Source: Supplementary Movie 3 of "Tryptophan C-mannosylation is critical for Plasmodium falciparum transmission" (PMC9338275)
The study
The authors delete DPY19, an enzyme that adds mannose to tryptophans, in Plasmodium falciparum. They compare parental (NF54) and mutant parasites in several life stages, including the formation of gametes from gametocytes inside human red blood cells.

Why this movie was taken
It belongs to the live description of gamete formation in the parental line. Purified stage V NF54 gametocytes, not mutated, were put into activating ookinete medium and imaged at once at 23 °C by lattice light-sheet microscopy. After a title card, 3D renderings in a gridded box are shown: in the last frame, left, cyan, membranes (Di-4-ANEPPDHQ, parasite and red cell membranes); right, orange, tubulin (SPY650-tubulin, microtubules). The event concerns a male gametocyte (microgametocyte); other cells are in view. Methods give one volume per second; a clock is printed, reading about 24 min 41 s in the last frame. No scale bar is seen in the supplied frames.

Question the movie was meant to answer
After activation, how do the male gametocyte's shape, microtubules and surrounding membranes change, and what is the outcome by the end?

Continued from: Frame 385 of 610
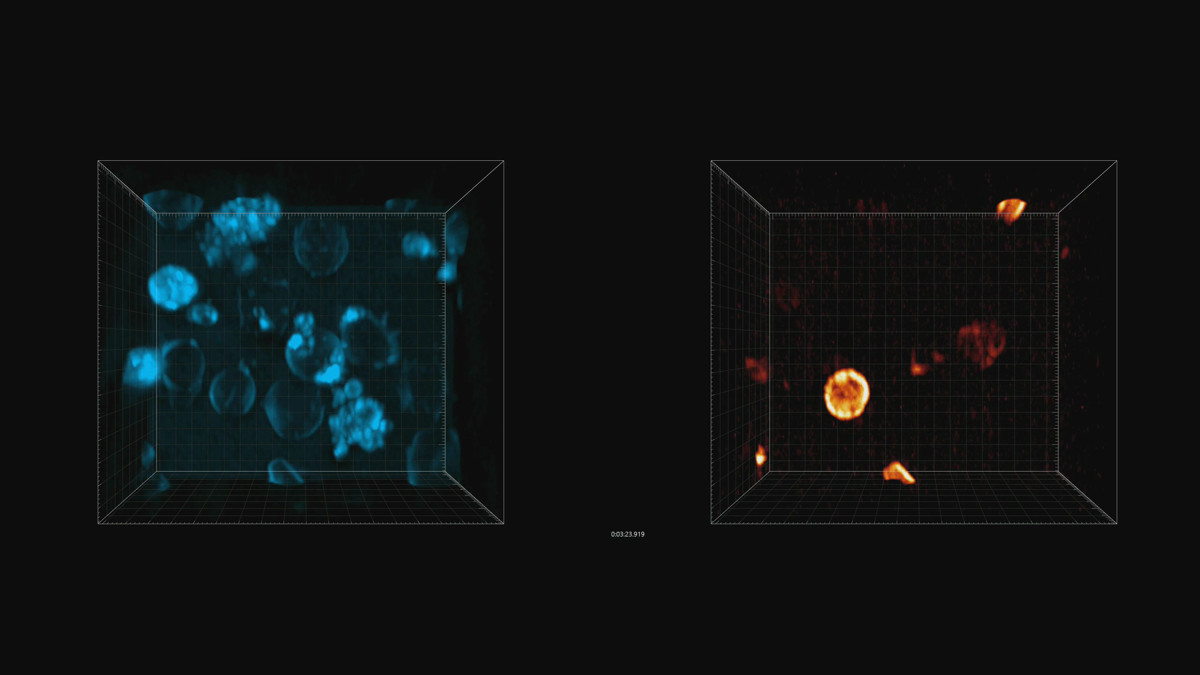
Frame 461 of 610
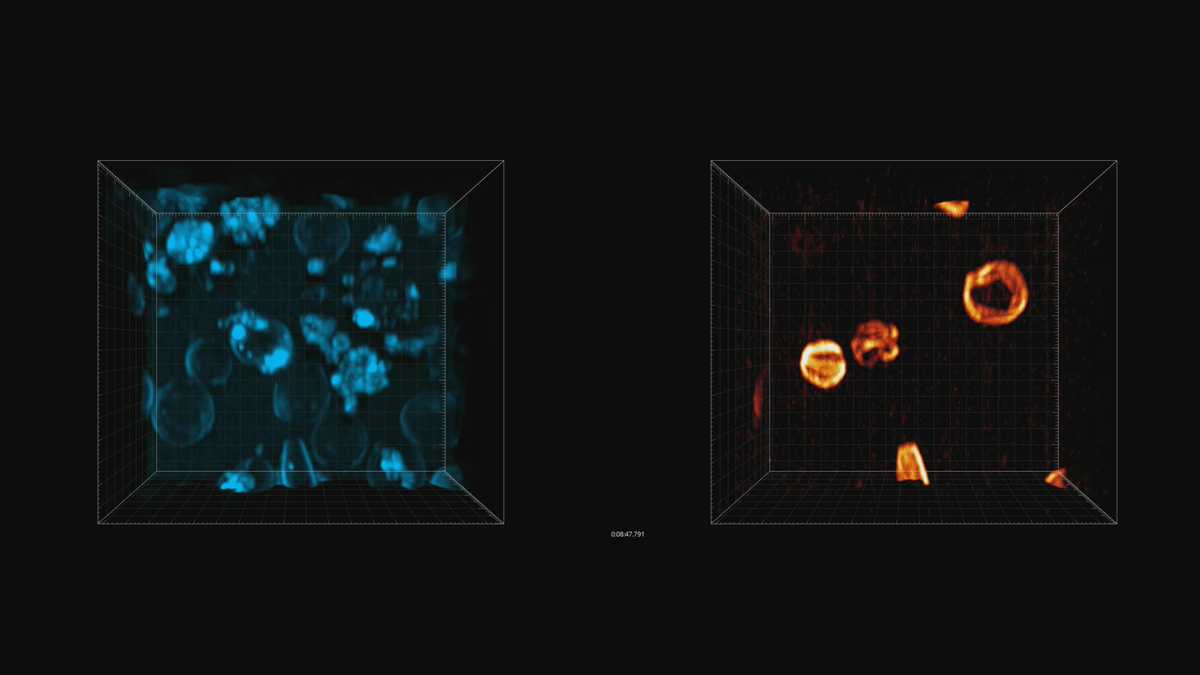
The two males now differ at the membrane step, well before either one's axonemes are freed. The one that later exflagellates has a thin Di-4-ANEPPDHQ envelope at 3 min 24 s, but only scattered fragments at 3 min 30 s, and no continuous outline returns. A change within seconds suggests rupture and vesiculation; in *P. berghei* the red cell membrane breaks into vesicles within seconds in most cells, and these stay beside the parasite for minutes (PMC5824807). The layer cannot be identified here. Its SPY650-tubulin then becomes a ring that widens from about 5 to 7 µm by 8 min 48 s, so its axonemes seem to keep assembling after the envelope has gone, minutes before they uncoil.

In the outlined male, tubulin specks become a small loop by 4 min 42 s, then thick crossing bundles by 8 min 48 s. These stay inside a rounded envelope with intensely stained caps on opposite flanks. Axoneme assembly thus proceeds without envelope loss, placing the fault in egress, though a small pore could be missed.

The bright sphere remains round, about 5.3 by 4.9 µm, with its tubulin rim unbroken.

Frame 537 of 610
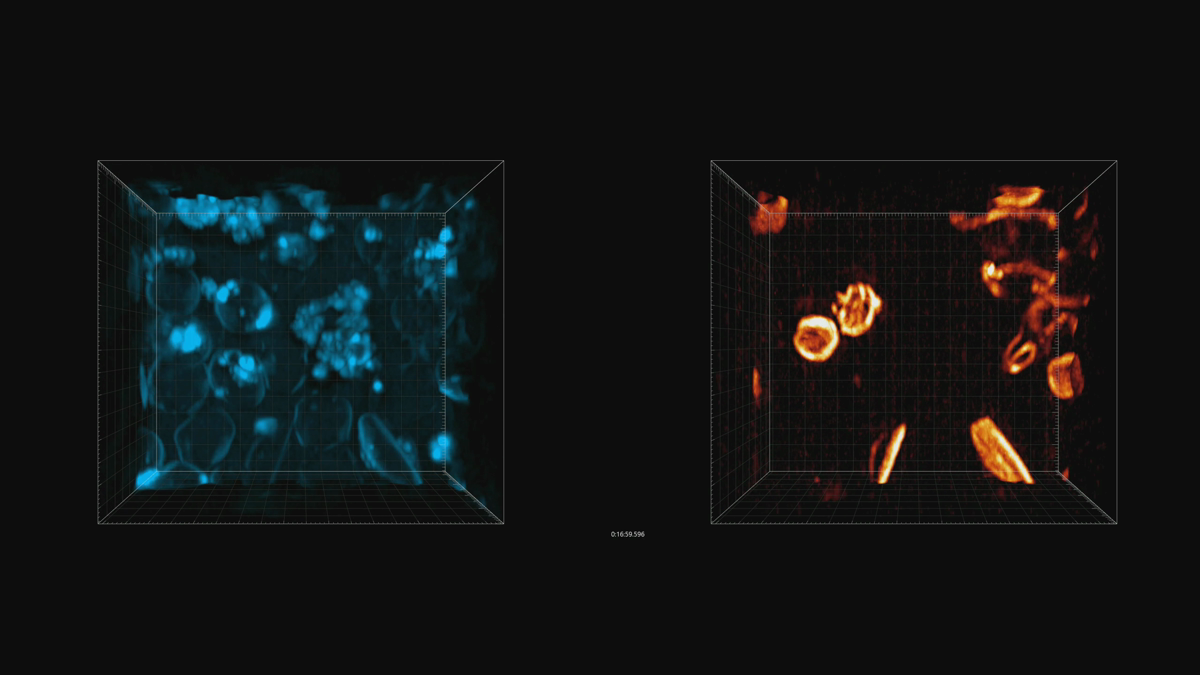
The outlined male keeps its axonemes inside a persistent membrane, which is the best evidence so far for a block at egress. This is a replay, but with Di-4-ANEPPDHQ viewed alone, a thin, nearly complete envelope still surrounds this cell at 17 min, with intensely stained material on opposite flanks much as at 8 min 48 s. SPY650-tubulin brightens as its bundles thicken and rearrange, through continued assembly or dye uptake. Their uneven margin at 17 min still fits inside the envelope, so I see no flagellum escaping. Confined beating is plausible, but rotation could also change the pattern, and the label cannot tell vacuole from red cell membrane.

The other male's filaments spread and bend through a region of membrane fragments, with no continuous envelope, so envelope loss and axoneme release go together there. The bright sphere stays round with its rim. The straight 9 µm gametocyte keeps a lens-shaped membrane around its lengthwise tubulin streaks, as expected if it has neither rounded up nor left its host.

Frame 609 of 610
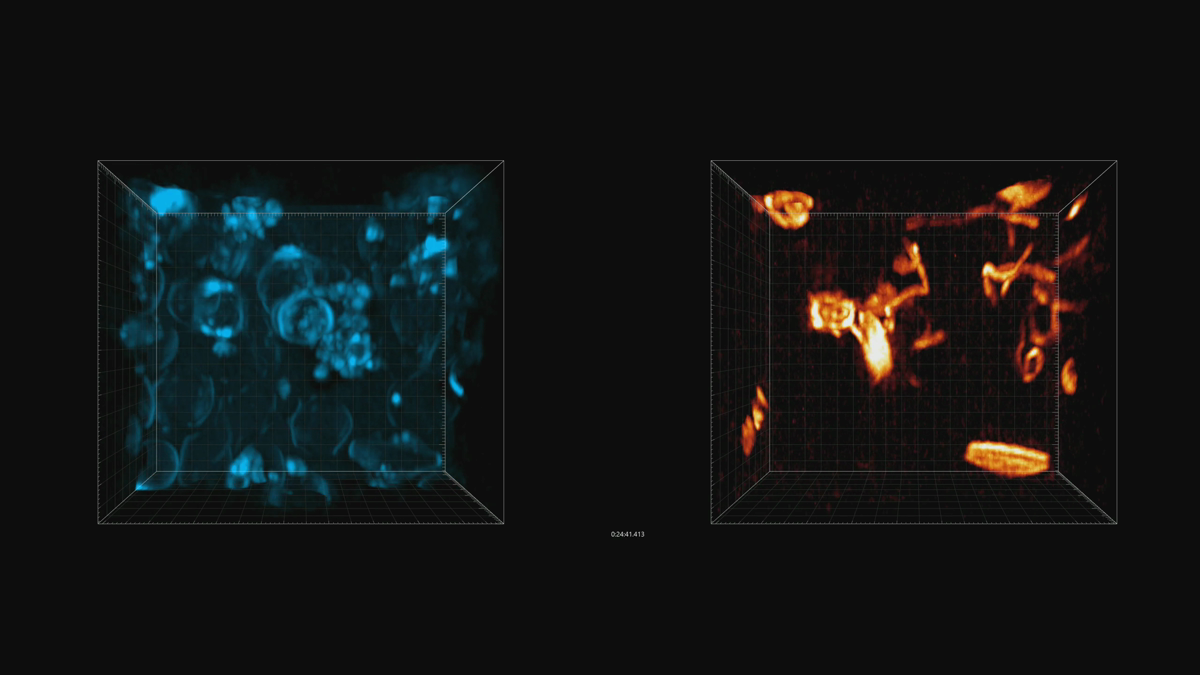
The outlined male ends with its axonemes built but still trapped: by 24 min 41 s, about 15 minutes after its neighbour exflagellated, it has not egressed. Its SPY650-tubulin bundles form a ring by about 18 min 50 s and, from about 24 min, a compact mass of crossing strands, still within a rounded Di-4-ANEPPDHQ envelope with membrane-rich caps at opposite flanks. Assembly without envelope loss points to failed membrane opening, though the unopened layer and the cause remain unknown.

From about 20 min 25 s, flagella beside this male probably belong to the parasite that swept in, since they arrive with it; a spindle-shaped gametocyte comes with them. They move other cells: between about 20 min 55 s and 21 min 40 s the bright sphere is carried some 13 µm past the outlined male, and a thin, straight gametocyte is later drawn up from the edge. Exflagellating males are known to bind other cells this way. The trapped male is touched repeatedly, yet this does not release its axonemes.

Most of the first exflagellating male's filaments now hold their shape, suggesting spent or stuck axonemes, but one keeps swinging to the end and the folded loop partly opens at about 24 min. The 9 µm gametocyte stays straight, so activation was uneven across the parasites.

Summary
A mature gametocyte lies inside a vacuole and a red cell, held elongated by what remains of its cortical microtubules. From other work, activation makes it round up, and a male then builds axonemes in its cytoplasm while the two surrounding membranes are broken.

Here these steps come apart. The outlined male, elongated at first, is nearly round by 48 s. Its tubulin specks form a small loop by 4 min 42 s and thick crossing bundles by 8 min 48 s. These strengthen and rearrange but stay inside a membrane envelope to 24 min 41 s. A second male drifts in, loses its envelope between 3 min 24 s and 3 min 30 s, widens its tubulin ring, uncoils after about 9 min, and has at least five filaments by 10 min 18 s. A bright, tubulin-caged gametocyte, probably female, goes from spindle to sphere between about 1.5 and 4 min, keeping its tubulin rim. Another, probably exflagellating, parasite arrives by 20 min 23 s and drags cells about. Some gametocytes stay straight throughout, so activation was uneven.

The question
The movie answers this largely. The outlined male rounds from an elongated form to about 6.5 by 6 µm within the first minute (frames 45–55), its outer membrane unbroken. It assembles axoneme-like bundles but does not exflagellate: its microtubules go from specks to a loop and crossing bundles (frames 105–205), then a ring and a compact mass (frames 287–297, 603–609). A rounded membrane envelope with membrane-rich caps persists (frames 461, 537, 609). The other male's envelope loss (frames 113–115, 385–387) and release (frames 185–205) in the same medium show that conditions permitted egress.

Cell turning may contribute to the apparent rounding, single axonemes are not resolved, and Di-4-ANEPPDHQ cannot show whether the vacuole or the red cell membrane stayed closed, or why.

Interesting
1. The second male's envelope fragments over five minutes before its axonemes uncoil, while the outlined male builds axonemes without opening. Membrane opening thus seems separate from axoneme assembly and beating, in line with *P. berghei*, where a mutant without motile flagella still egresses (PMC5824807). I am moderately confident; it is one cell of each kind. Separate vacuole and red cell membrane markers, timed across many males, would test it.

2. The bright sphere keeps a strong tubulin rim and no recognisable axonemes for at least 20 min after starting to round, and a thin envelope can still be seen around it at about 19 min. It matches cells that the authors label macrogametocytes in companion movies, including one that fails to egress, so it is probably a female that rounded without leaving its host. Rounding then does not require loss of cortical polymer, although fixed cells show that polymer being degraded within minutes (PMC8789139). The rounding is fairly certain, the sex less so. Sex-specific reporters with an inner membrane complex marker would help.

3. The trapped male's bundles sometimes shift while its membrane caps stay on similar flanks. Axonemes may beat while confined, so motility would not depend on egress, nor suffice for it. My confidence is low, because rotation could look similar. Faster imaging with a fixed cell-body marker, with and without dynein inhibition, would separate the two.

